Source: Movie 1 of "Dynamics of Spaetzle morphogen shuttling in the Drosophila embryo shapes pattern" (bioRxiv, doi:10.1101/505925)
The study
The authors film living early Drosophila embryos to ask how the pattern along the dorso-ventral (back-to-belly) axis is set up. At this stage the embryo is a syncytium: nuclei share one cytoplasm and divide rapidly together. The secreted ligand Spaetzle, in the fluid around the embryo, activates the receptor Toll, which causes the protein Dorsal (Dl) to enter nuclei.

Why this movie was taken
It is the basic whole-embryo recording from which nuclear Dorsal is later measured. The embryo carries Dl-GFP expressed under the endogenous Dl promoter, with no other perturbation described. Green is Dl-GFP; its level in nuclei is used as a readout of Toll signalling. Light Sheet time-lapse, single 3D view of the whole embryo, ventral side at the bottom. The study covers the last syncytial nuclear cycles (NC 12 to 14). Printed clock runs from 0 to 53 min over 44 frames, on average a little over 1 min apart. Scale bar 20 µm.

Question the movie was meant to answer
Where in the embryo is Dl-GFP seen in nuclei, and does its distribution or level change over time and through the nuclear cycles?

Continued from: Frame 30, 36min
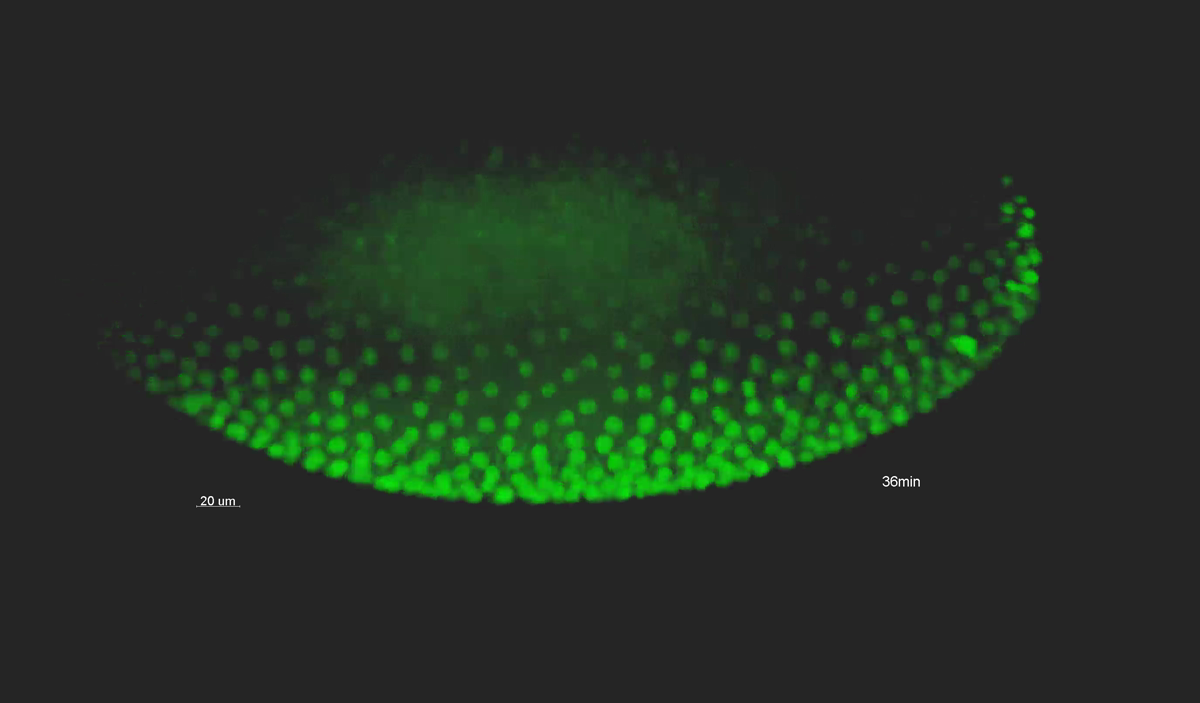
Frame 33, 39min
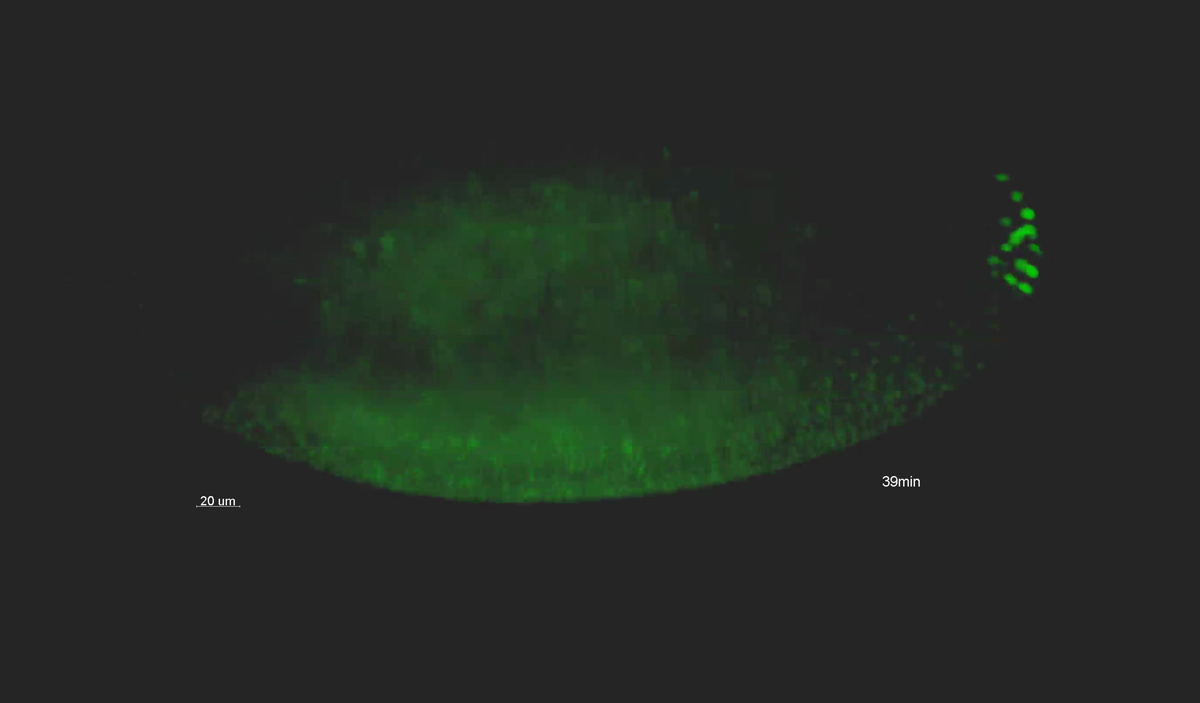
The ventral nuclei finish releasing Dorsal, and the posterior ones have probably begun to re-form after mitosis. Over about two minutes the draining nuclei shrink into small irregular bodies that last longest mid-ventrally, as in the earlier poles-to-middle wave. By 39 min hardly any nuclei stand out there, while a diffuse haze lines the ventral side. Released Dorsal therefore stays ventrally enriched in the shared cytoplasm, probably because the gap is too short for it to even out and Toll keeps freeing it from Cactus locally.

On the posterior flank, almost empty at 38 min, tiny puncta appear by 39 min. They are smaller and more closely packed than the previous nuclei, as expected of daughters starting import. They come first near the posterior, one of the two ends where loss began; the anterior end shows none yet.

The probable pole cells keep bright nuclear Dorsal, now isolated at the tip. The large posterior body dimmed with its neighbours, so it was probably an abnormal syncytial nucleus releasing Dorsal late, not a displaced pole cell or one that missed mitosis.

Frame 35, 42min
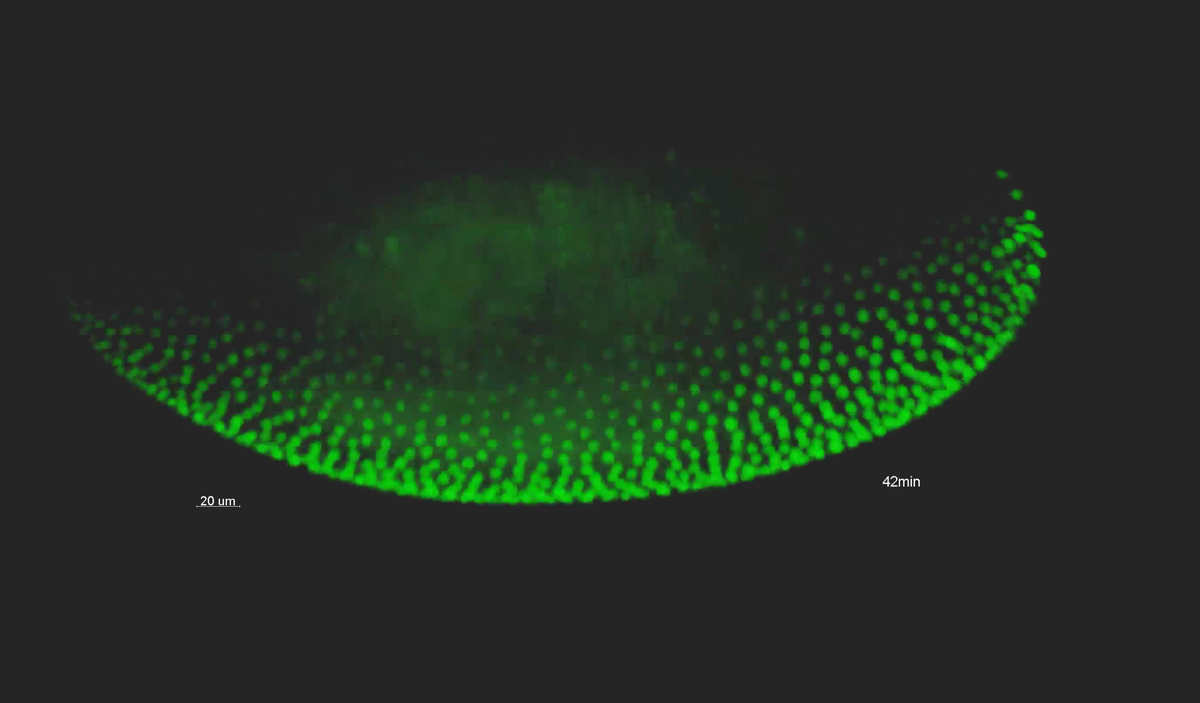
Ventral nuclei refill with Dorsal along the whole embryo, so its gradient is being rebuilt for a fourth time. From the scattered posterior puncta at 39 min, a continuous array of small nuclei forms by 41 min, and within another minute the nuclei are larger, rounder and much brighter. The ventral haze shrinks as they fill, again suggesting that Cactus-free Dorsal was waiting in the cytoplasm for envelopes to close.

Posterior nuclei lead at 41 min, being larger than mid-ventral ones, while anterior nuclei are still small and faint. Recovery is thus clearly ahead only posteriorly in this side view, although loss began at both ends. In the authors' ventral projection (their Movie 2) refilling leads at both ends, posterior first and the middle last, so the anterior lag here may be partly optical.

The gradient keeps its ventral peak and fades up the flanks, with no array dorsally. Nuclei now lie about 10 µm apart against about 14 µm in the previous array, as one intervening division would produce. This array follows the last by about 13 min. Its spacing matches the 9 to 10 µm expected at NC13 rather than about 6.6 µm at NC14 (from the density in PMC5374399), so this is probably NC13, whose interphase is known to be longer than those before it.

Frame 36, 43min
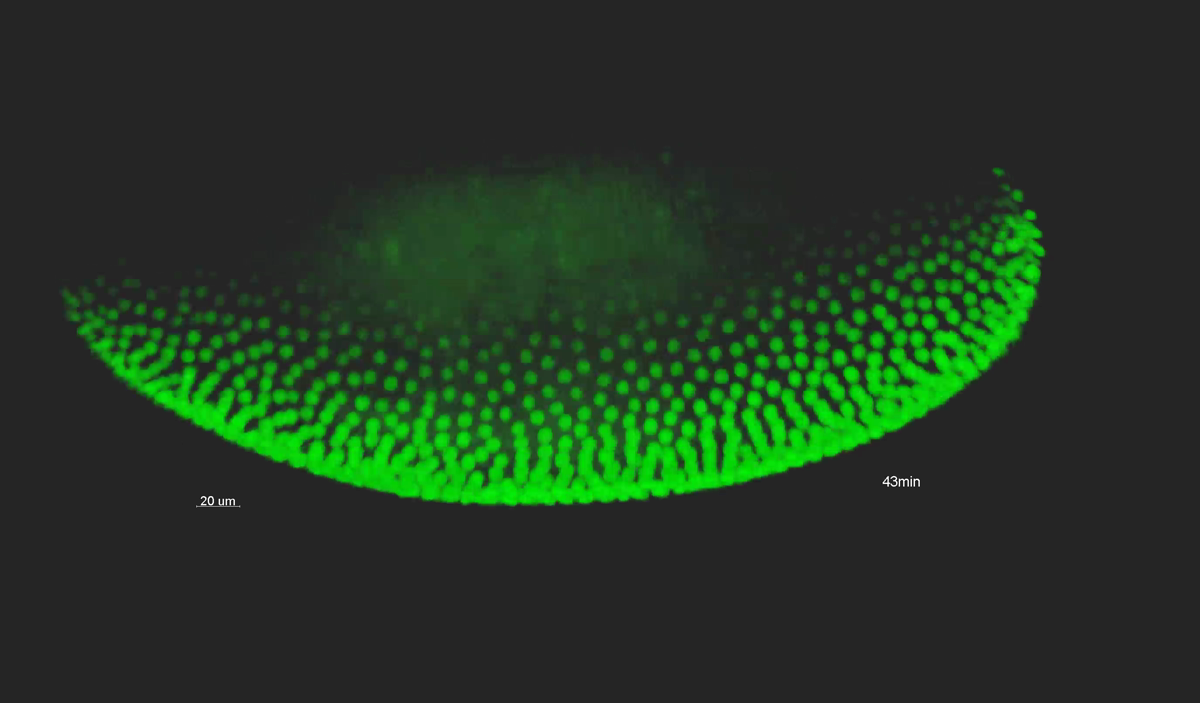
Dorsal import is now in its fastest phase along the whole embryo. Within about a minute, ventral nuclei swell and brighten until they look saturated and merge in projection, while flank nuclei also grow rounder and brighter but remain graded. The anterior nuclei, small and faint before, have largely caught up with the posterior ones, so the posterior lead probably reflected earlier envelope re-formation rather than stronger Toll activity there.

The mid-ventral haze thins sharply as the nuclei around it fill, as expected if they are drawing on Dorsal already freed from Cactus; the haze higher in the mid-embryo hardly changes, so it is probably a separate yolk or Cactus-bound signal.

Fainter nuclei become visible higher on the flanks at both ends, with the dorsal side still without an array. Because the nuclei below them brighten too, this looks like the whole gradient gaining amplitude, with weak nuclei crossing detection, rather than Dorsal spreading dorsally.

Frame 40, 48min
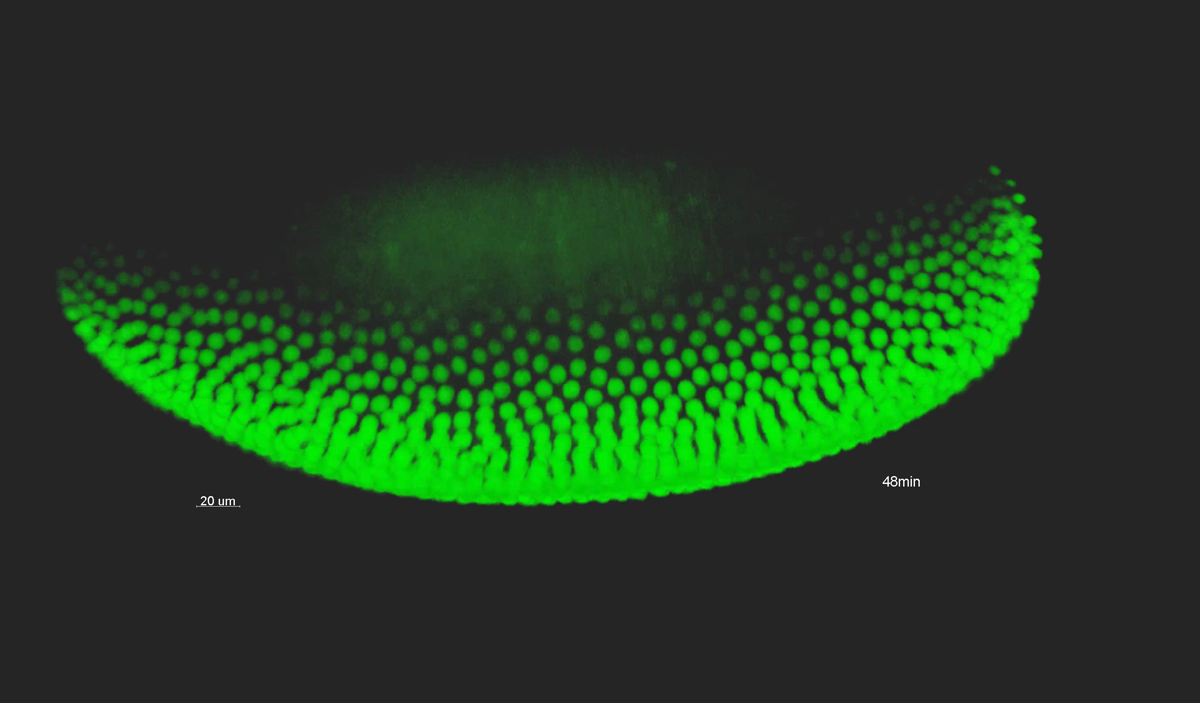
Ventral nuclei keep accumulating Dorsal, so Toll signalling and import are still active while the gradient probably becomes steeper. Most swelling and brightening comes by 46 min, with smaller gains to 48 min. The band of nuclei bright enough to merge in projection widens up the ventral flanks, but the faintest, most dorsal rows change little after about 46 min and no array forms on the dorsal side. The widening therefore probably reflects more nuclei reaching the top of the display range in place, not the Dorsal domain spreading. The even "whole gradient" rise I described at 43 min now holds mainly for the ventral and mid-flank nuclei, as expected if Cactus-free Dorsal is supplied fastest ventrally.

The mid-ventral haze has been drawn down, so further gains probably depend on Dorsal newly freed from Cactus.

Nuclei at both ends remain round and full 7 to 9 min after this array formed. This interphase is therefore already about as long as the previous one, with no sign of a mitotic wave, as expected of the longer NC13.

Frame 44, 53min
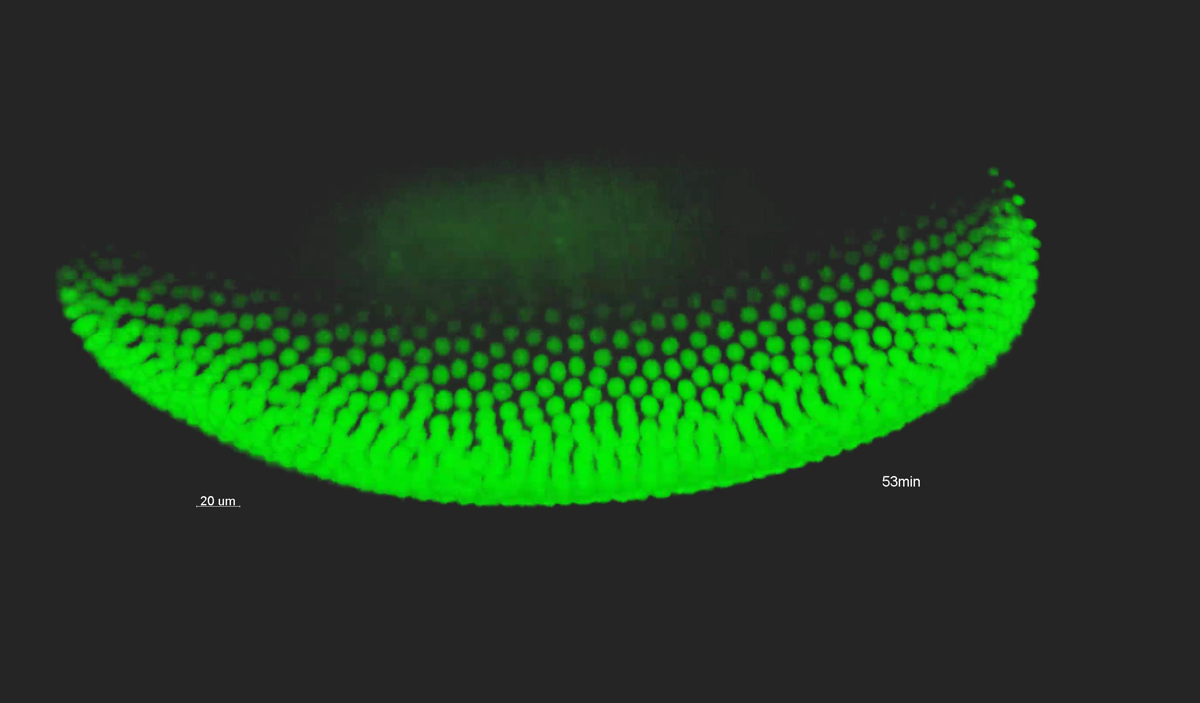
Ventral and mid-flank nuclei keep gaining Dorsal about 13 min after this array formed, so Toll signalling is still supplying Cactus-free Dorsal. The rise is now slow and steady, as expected once the pool waiting in the cytoplasm has been used. It is clearest toward the anterior, where lower-flank nuclei brighten until they merge in projection. The faintest upper rows no longer gain and, if anything, dim slightly, most in the mid-embryo, where thinning haze explains part of the change. The dorsal side still shows no array. The graded domain therefore grows steeper without spreading, perhaps because export and Cactus outpace the weak Toll signal on the upper flanks. Levels in the most ventral nuclei are compressed near the top of the display range.

Nuclei at both ends stay round and full, well past the previous 8 min, so no mitotic wave has begun. The assignment to NC13 holds: flank nuclei are still roughly 9 to 10 µm apart, whereas NC14 nuclei lie nearer 6.6 µm, and array intervals of about 10, 11 and 13 min suit NC10 to 12 leading into a longer NC13. Another division is then still to come, though this recording ends before it.

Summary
The syncytial fly embryo reads ventral Toll signalling through Dorsal import. In known biology, Spaetzle activates Toll, Cactus is degraded, and freed Dorsal enters nuclei. Here, ventral nuclei filled four times, with arrays appearing at about 5–6, 15–16, 27 and 39–41 min. Each time they swelled and brightened in place, strongest ventrally, fading up the flanks and without an array dorsally.

Between fillings, nuclei lost Dorsal nearly together, beginning at about 10–11, 21–22 and 33–35 min. Spacing fell from about 25 to 19, 14 and 10 µm in successive arrays, as one doubling per gap predicts, so the losses were very probably mitoses that opened nuclear envelopes, although chromosomes are unlabelled. The rapid refilling, while the ventral haze thinned, suggests that freed Dorsal waited in the cytoplasm. The last interphase was the longest: nuclei gained Dorsal quickly until about 46 min, then slowly to 53 min. Ventral and mid-flank levels rose while the dorsal limit hardly moved. The spacings match NC10, 11, 12 and 13 (scaled from the NC14 density in PMC5374399), so NC14 is probably not reached. The authors' ventral projection (their Movie 2), which runs longer, fits this: it shows a further division and then a long interphase.

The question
Dl-GFP accumulates in ventral nuclei along nearly the whole embryo, grades down the flanks and is undetectable in dorsal interphase nuclei (21, 35 and 53 min). It is graded by NC12 and probably already at NC10. The level is dynamic: it rises within each interphase, collapses at each probable mitosis (0, 15, 26 and about 39 min show little or no array) and is rebuilt in the same orientation. Bright nuclei occupy a wider ventral band at 35 min than at 21 min, and a wider one still at 53 min. In the last interphase the faintest rows stop rising after about 46 min while ventral and mid-flank nuclei continue, so the gradient steepens rather than spreads.

The movie answers the location and cycling clearly, but the level only partly. The display compresses the ventral peak, projection merges ventral nuclei, and cycle numbers are inferred. The authors' per-nucleus plot (their Movie 3) does show the peak rising within each of its later interphases while the sides fall. Meanwhile the mid-embryo haze lost roughly two thirds of its brightness here, through bleaching, transfer into nuclei or both. It is one embryo.

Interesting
1. Faint bodies dotted the dorsal cortex during losses (11, 22 and, most weakly, 36 min). Dorsal may enter opened dorsal nuclei or gather around spindles without Toll activation. I am fairly sure of the timing, but not the cause. Imaging Dl-GFP with histone-RFP and a spindle marker, including in embryos lacking Toll signalling, would test this.

2. At 35 min loss began at both ends, and posterior nuclei were ahead at every refilling (6, 16, 27 and 41 min). Anterior nuclei lagged in this view, but Movie 2 shows both ends ahead of the middle. Mitotic waves could therefore offset when nuclei read Toll along the embryo. I am confident of the posterior lead, less so of any consequence. Histone-RFP and live transcription of a Dorsal target could show whether gene onset follows.

3. Probable pole cells kept nuclear Dorsal while neighbours lost it (22–26 and 36–39 min), but no such cluster survived the first loss at 11 min. This fits pole cells cellularising around NC10 (PMC9812407) and then cycling separately; different Dorsal regulation is also possible. Identity is likely and function unknown. Vasa labelling would identify them; comparing embryos lacking Toll would test whether retention needs signalling.

